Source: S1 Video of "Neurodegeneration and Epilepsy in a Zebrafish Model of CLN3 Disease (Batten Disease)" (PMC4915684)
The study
The authors inject zebrafish embryos with antisense morpholinos against cln3 and compare them with uninjected wild-type fish in body form, behaviour, brain recordings and stained tissue.

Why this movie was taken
It is the wild-type control for a test of spontaneous movement, in which coils or tail flicks are counted by eye for each embryo. The embryos are 36 hours post-fertilisation, still in their chorions, in a group of 10 in a petri dish, seen in greyscale through a stereomicroscope. There is no fluorescent marker and no stimulus is described. Single panel. Recordings in the study were 3 min at 30 frames per second; how much of that this clip covers, and whether it plays at real speed, is not stated. No clock is printed, and no scale is given. The iSkysoft logo is a software watermark; many file frames are repeats.

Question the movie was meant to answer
What spontaneous movements do wild-type embryos make inside the chorion at this age, how often, and how strongly?

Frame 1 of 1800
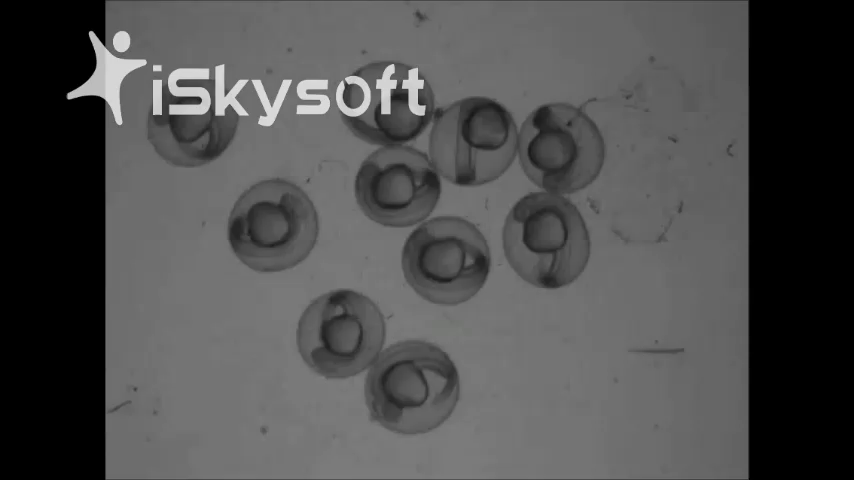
Ten wild-type zebrafish embryos, each sealed in its chorion, carry the motor system under test: hindbrain and spinal cord neurons driving the segmented muscle on either side of the trunk and tail. In each, the body wraps around the dense, round yolk. The lowest embryo shows this best, its trunk following the chorion wall and its tail curving back with clear fluid between it and the yolk. That fluid leaves room to bend, but a body longer than the chorion's diameter must stay curled even when its muscles are relaxed.

From other work, spontaneous coiling starts near 17 hours, when electrically coupled spinal interneurons and motor neurons fire in rhythmic bursts, contracting one side and then the other. It peaks within a few hours, then wanes as chemical synapses mature and touch responses and swimming emerge. At 36 hours I would therefore expect occasional coils or flicks separated by long rests.

The count gives the baseline for cln3 morphants. Cln3 is a lysosomal membrane protein, so a changed count could reflect altered neuronal excitability, but also muscle weakness or developmental delay. Here the embryos look intact and folded at rest, though one still cannot separate resting curvature from an active bend.

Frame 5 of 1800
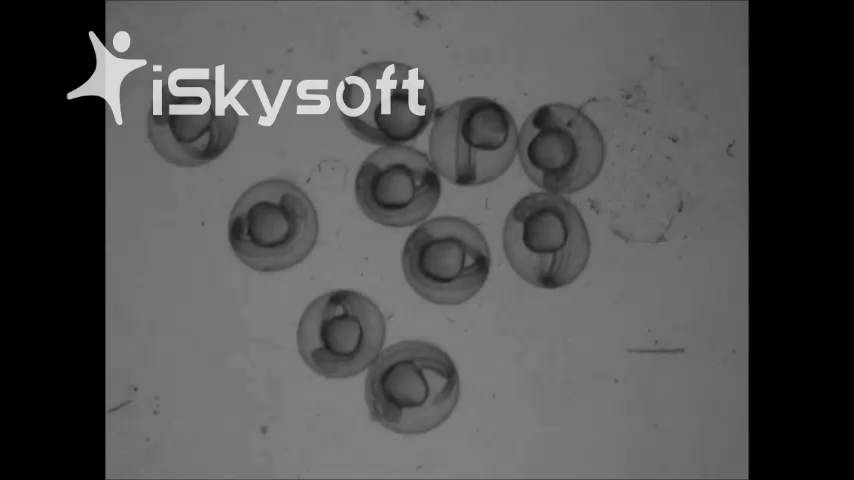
No embryo coils or flicks its tail over these four frames: every trunk and tail keeps the same curve around its yolk, including the lowest embryo, whose tail has fluid to move into. The faint gain in sharpness comes from video compression, not from muscle activity.

Probably the spinal motor circuits are between bursts and the trunk muscle is relaxed, with the chorion alone holding each body folded. That stays a guess. At 30 frames per second the interval is only about 0.13 s, less if some frames are repeats, and embryonic coils in other work typically last around a second. Such brief stillness fits sparse, intermittent firing at 36 hours, but it says nothing yet about rate. These postures can serve as the reference for later bends, and a body that leaves its curve and returns to it would identify that curve as its resting one.

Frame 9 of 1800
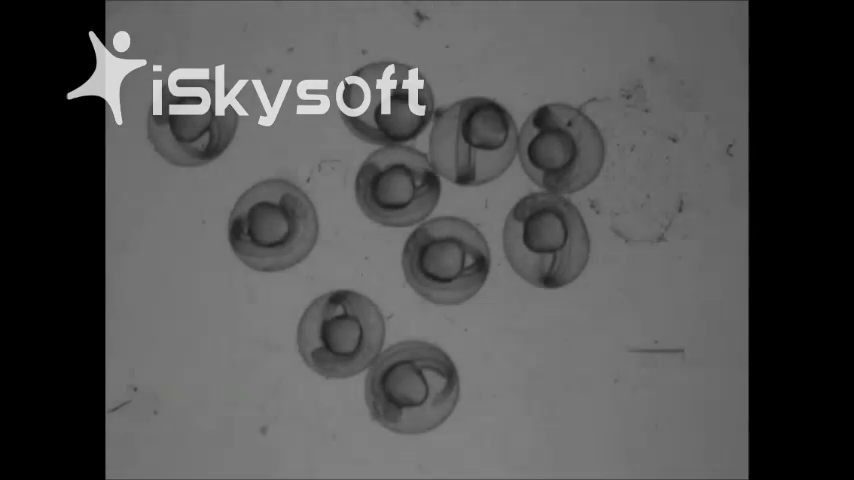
All ten embryos stay at rest: no trunk bends, no tail leaves its place beside the yolk, and no yolk rotates inside its chorion, as it might if the body were pushing against the wall. The lowest embryo's tail still borders the same pocket of clear fluid, so no contraction strong enough to shift it has occurred.

Each embryo's spinal circuit should fire independently of its neighbours', so shared quiet is what infrequent bursts would produce, with the motor neurons probably silent and the muscle slack on both sides. The evidence remains thin: about 0.27 s since the first frame if playback is real-time, and repeated frames add no new observation. Weak twitches, or movement toward or away from the lens, could also go unseen, particularly in the two embryos partly hidden by the watermark.

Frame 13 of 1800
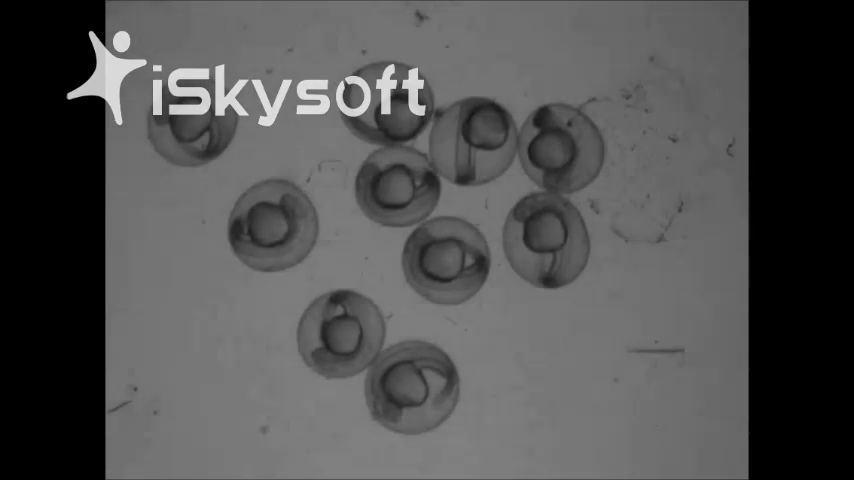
The embryos are still between movements: every trunk and tail holds its earlier curve, and the two embryos toward the open side of the dish keep the same head and tail positions against their yolks. No spinal burst has therefore recruited enough muscle to bend a body visibly. The quiet has now lasted about 0.4 s at most, still shorter than one typical coil in other work, so it adds little to an estimate of rate.

It does make it less likely that any of these postures is a coil caught partway, because a contracting or relaxing trunk would probably have shifted by now. The curves more likely reflect slack muscle folded by the chorion, although repeated frames could shorten the true interval and weaken that inference.

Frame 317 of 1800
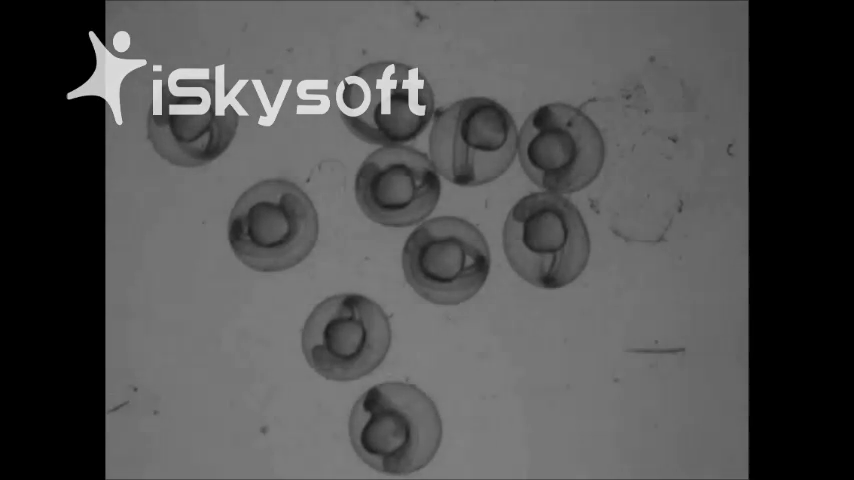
The lowest wild-type embryo has fired one strong burst, about 5 s into the clip if playback is real-time. After more than 4 s of rest, its trunk whipped round the yolk, the tail swinging across the fluid and then folding back, within about 0.8 s (frames 151 to 175). The body changed direction more than once, so probably muscle on both sides contracted in turn, rather than one side giving a single coil.

The bending then stopped, but the capsule kept rolling for another 2 s or so, ending nearly half its own diameter away. The burst had probably moved the dense yolk off balance, and the chorion rolled until it settled. The embryo now lies mostly along one side of the chorion, leaving the other side clear.

Its touching neighbour shifted by about 4% of its width and turned by roughly 12 degrees as the capsule rolled past. Its body kept the same fold throughout, so it was probably dragged by contact rather than moved by its own muscle. The other eight embryos made no visible flick, and their chorions kept their places, arguing against a current or a knock to the dish.

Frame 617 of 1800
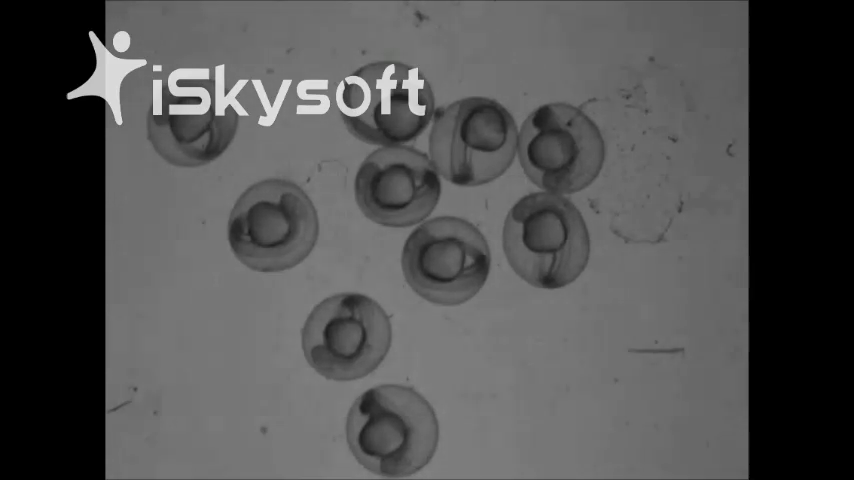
All ten wild-type embryos rest through these roughly 10 s (assuming real-time playback): none shows a burst, not even a flick that bends the body and returns it. The lowest embryo still lies along one side of its chorion, with the other side clear. A coil held by contracting muscle would not be expected to last this long, so this posture is most likely a relaxed body held by the chorion wall. That suggests a strong burst can leave an embryo in a new resting fold, rather than always restoring the old one.

Its chorion shifts by only about 4% of its width, gradually and without any abrupt movement, while the body inside tilts slightly. This is probably the capsule and yolk settling after the earlier roll, not a weak flick.

Long rests broken by occasional strong bursts would fit spinal circuits past their first coiling peak. One burst among ten embryos in about 20 s is still too few for a rate, and a twitch too small to shift the outline could be missed.

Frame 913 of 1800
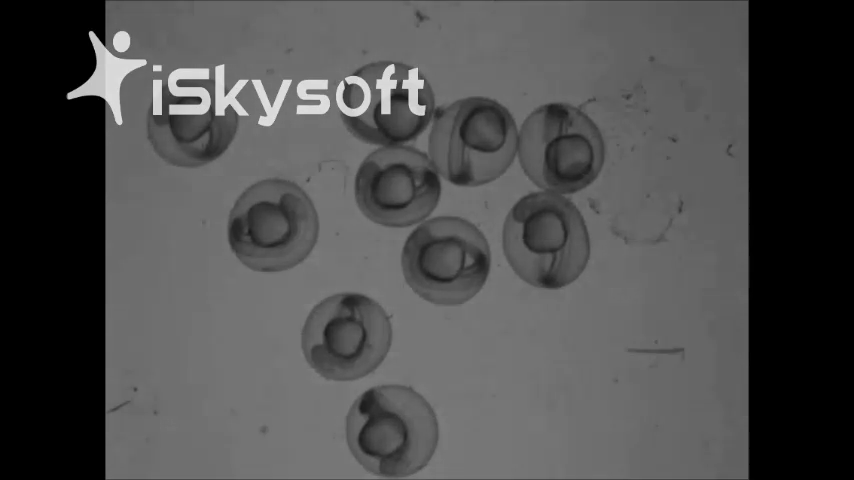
A second wild-type embryo, the one beside the debris ring, has fired a strong burst after some 26 s of rest (if playback is real-time). In about 0.5 s (frames 784 to 799) its trunk swung over the yolk and the whole embryo turned inside the chorion. Its yolk has moved from one side of the chorion to the other, and the trunk now runs as a straight segment with the clear fluid on the opposite side. The movement then stopped, leaving only a slow drift of the trunk, so the muscle has probably relaxed in this new fold.

Its chorion stayed in place and the touching neighbours did not shift, so a push from them is unlikely. Probably the contracting trunk pushed on the wall and turned the embryo through the fluid, whereas the lowest embryo's capsule moved as well. This supports the idea that strong bursts can reset the resting fold.

The other nine made no visible flick in these roughly 10 s. Two of ten embryos have therefore moved actively in about 30 s, once each.

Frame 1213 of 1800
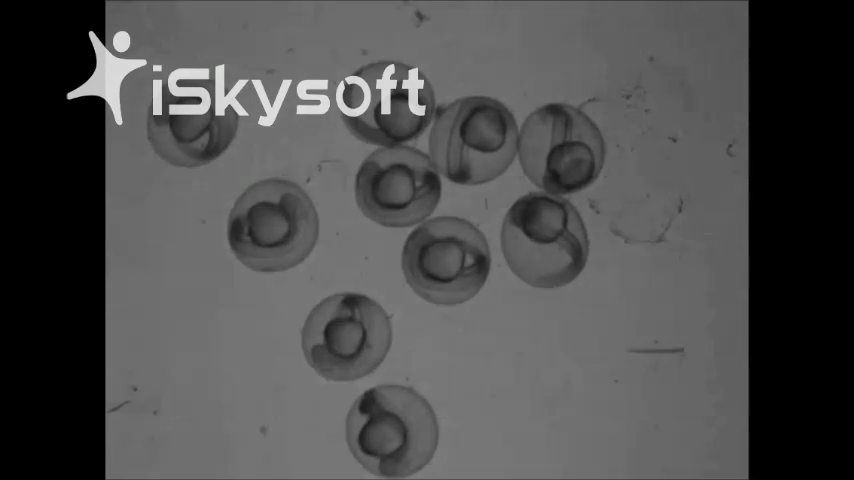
Two touching wild-type embryos nearest the debris ring have each fired one burst in these roughly 10 s (if playback is real-time). The upper one, which had already turned in the preceding interval, went first: over about 1 s (frames 931 to 961) its tail swept from one side of the yolk across to the other and then uncoiled into an arc along the wall. Its spinal circuit had recovered in about 4 s. Afterwards the body turned slowly back until the trunk again ran nearly straight to the wall, so the small difference from its earlier posture hides a large movement.

The lower one moved about 4.6 s later, within roughly 0.6 s (frames 1099 to 1117). Its trunk passed through an S-shape, with bends in opposite directions along the body, before coming to rest. Its dark head end now sits beside the yolk, and its trunk curves away around a large fluid pocket. An S-shape means more than a one-sided coil, and probably both sides were active.

Both chorions hardly moved. Other work finds touch responses present from about 21 hours (PMC3917250), but a gap of several seconds makes an immediate response to jostling unlikely; the two probably fired independently. The other eight made no visible flick, so activity looks uneven between embryos.

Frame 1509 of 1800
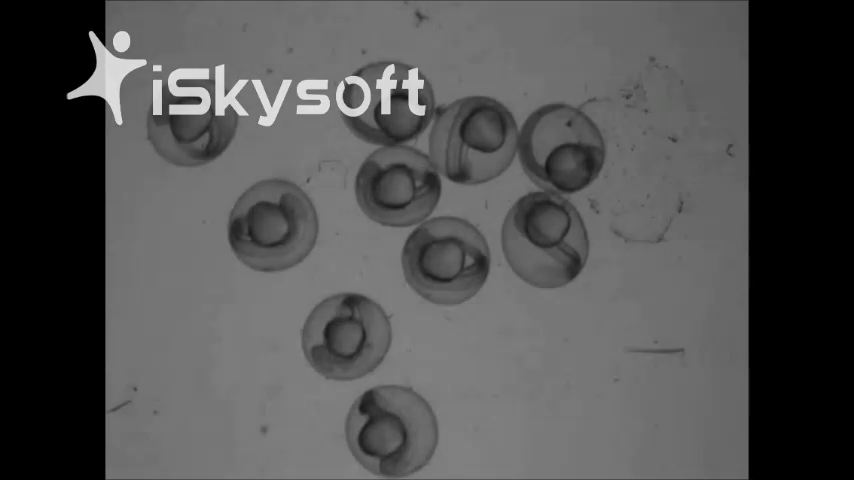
Only the upper of the two touching wild-type embryos beside the debris ring has fired again in these roughly 10 s (if playback is real-time), its third burst in three successive intervals. In about 0.7 s (frames 1324 to 1345) its trunk bunched over the yolk, the tail swung round, and the body uncoiled against the chorion. The trunk, which had crossed the chorion as a nearly straight band, now curves along the wall around a large fluid pocket, and the head end has come to the other side of the yolk.

The lower embryo made no abrupt movement. It turned slowly, by about 7 degrees, and rolled until its trunk appeared as a straight segment ending in a dark mass at the wall, probably the body curving away along the line of sight. This steady, slowing change fits a relaxed body settling in fluid better than muscle contraction.

The upper embryo's burst came about 7 s after the lower one last moved actively, too late for an immediate touch response. Mutual stimulation therefore has little support, and one embryo is simply more active than its neighbours. The other eight kept their folds without a visible flick.

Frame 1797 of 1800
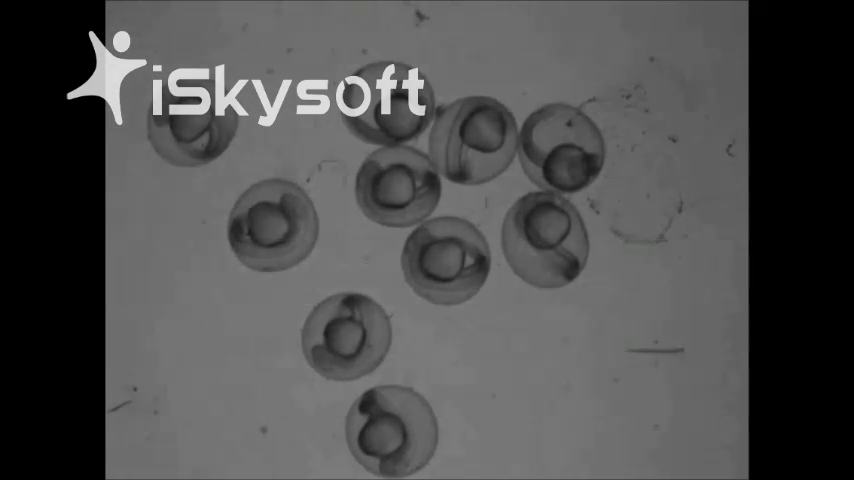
All ten wild-type embryos are without bursts in these roughly 10 s (if playback is real-time), and no visible flick interrupts the rest. The two touching embryos beside the debris ring are not quite stationary, though. The upper one turns smoothly by about 7 degrees, its trunk drawing away from the wall near the yolk, and the lower one by 3 to 4 degrees. Both turns slow as they proceed, so they are most likely relaxed bodies settling in the fluid after earlier bursts, perhaps as the dense yolk sinks or the bent trunk relaxes against the chorion. A weak, sustained muscle tone could contribute, but nothing here shows it.

Over about a minute, three embryos fired five bursts in all: one in the lowest embryo, three in the upper of the touching pair and one in the lower. The other seven showed no active movement. This fits strong but sparse and uneven activity of the spinal motor circuits. Twitches too small to shift the body's outline could still be missed, and three of five bursts came from one animal, so this dish alone gives a weak control for cln3 morphants.

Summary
Each embryo's spinal motor circuits drive the trunk muscle. At rest, slack muscle leaves the body folded by the chorion, so a burst shows as an abrupt turn into a new fold. All times assume 30 frames per second and real-time playback, making the clip about 60 s. Three of ten embryos fired five bursts. The lowest moved at about 5 s (frames 151 to 175); its capsule then rolled on for some 2 s, ended nearly half a diameter away and dragged its neighbour slightly. In the touching pair near the debris ring, the upper embryo moved at about 26, 31 and 44 s (frames 784, 931 and 1324) and the lower once, at about 37 s (frame 1099). Each burst lasted roughly 0.5 to 1 s. The lower embryo's later change of posture was a slow settling turn. The other seven made no visible active movement.

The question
The movie largely answers this for one dish. The movements are strong, whole-body bends, not isolated tail flicks: the tail sweeps across the chorion, one trunk passes through an S-shape, and all five bursts reposition the body. Five bursts in ten embryos is about 0.5 per embryo per minute, ranging from none to three. Each burst contains several bends, so a count of coils would be higher. Twitches too small to move the outline could be missed, and force cannot be measured. Single coils in other work last from hundreds of milliseconds to about 1 s (PMC8492062), which fits near real-time playback without proving it. Other work describes faster, more vigorous, coordinated coiling between 27 and 36 hours, involving glutamate and glycine receptors (PMC10293418), which these bursts resemble. In the study's similar-length morphant clip, eight of ten embryos moved, most of them repeatedly, so the wild-type pattern here is fewer movements; two dishes cannot establish a difference.

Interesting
1. The upper embryo fired three bursts within about 19 s, after 26 s of rest, then none for the last 15 s. Its spinal circuit may fire in clusters, or this may be chance. Confidence is low: one embryo, three events. Long recordings of isolated embryos, with interval statistics, would test this.

2. Contact seems not to trigger bursts directly. The touching pair's bursts were separated by about 5 and 7 s, too long for an immediate touch response, and the neighbour dragged by the rolling capsule stayed folded. Confidence is moderate, because slower effects on excitability remain possible. Event times from many touching and separated embryos would show whether one raises the other's rate.

3. Bodies reorient slowly without bursts. The upper and lower embryos of the pair turn by about 10 degrees or more after their last bursts, ever more slowly, and the embryo beside the upper one turns about 5 degrees over the minute without a flick. I am fairly sure of these drifts, less of their cause: yolk weight, elastic relaxation against the chorion or weak muscle tone. Rolling tricaine-anaesthetised embryos would reveal any passive drift.

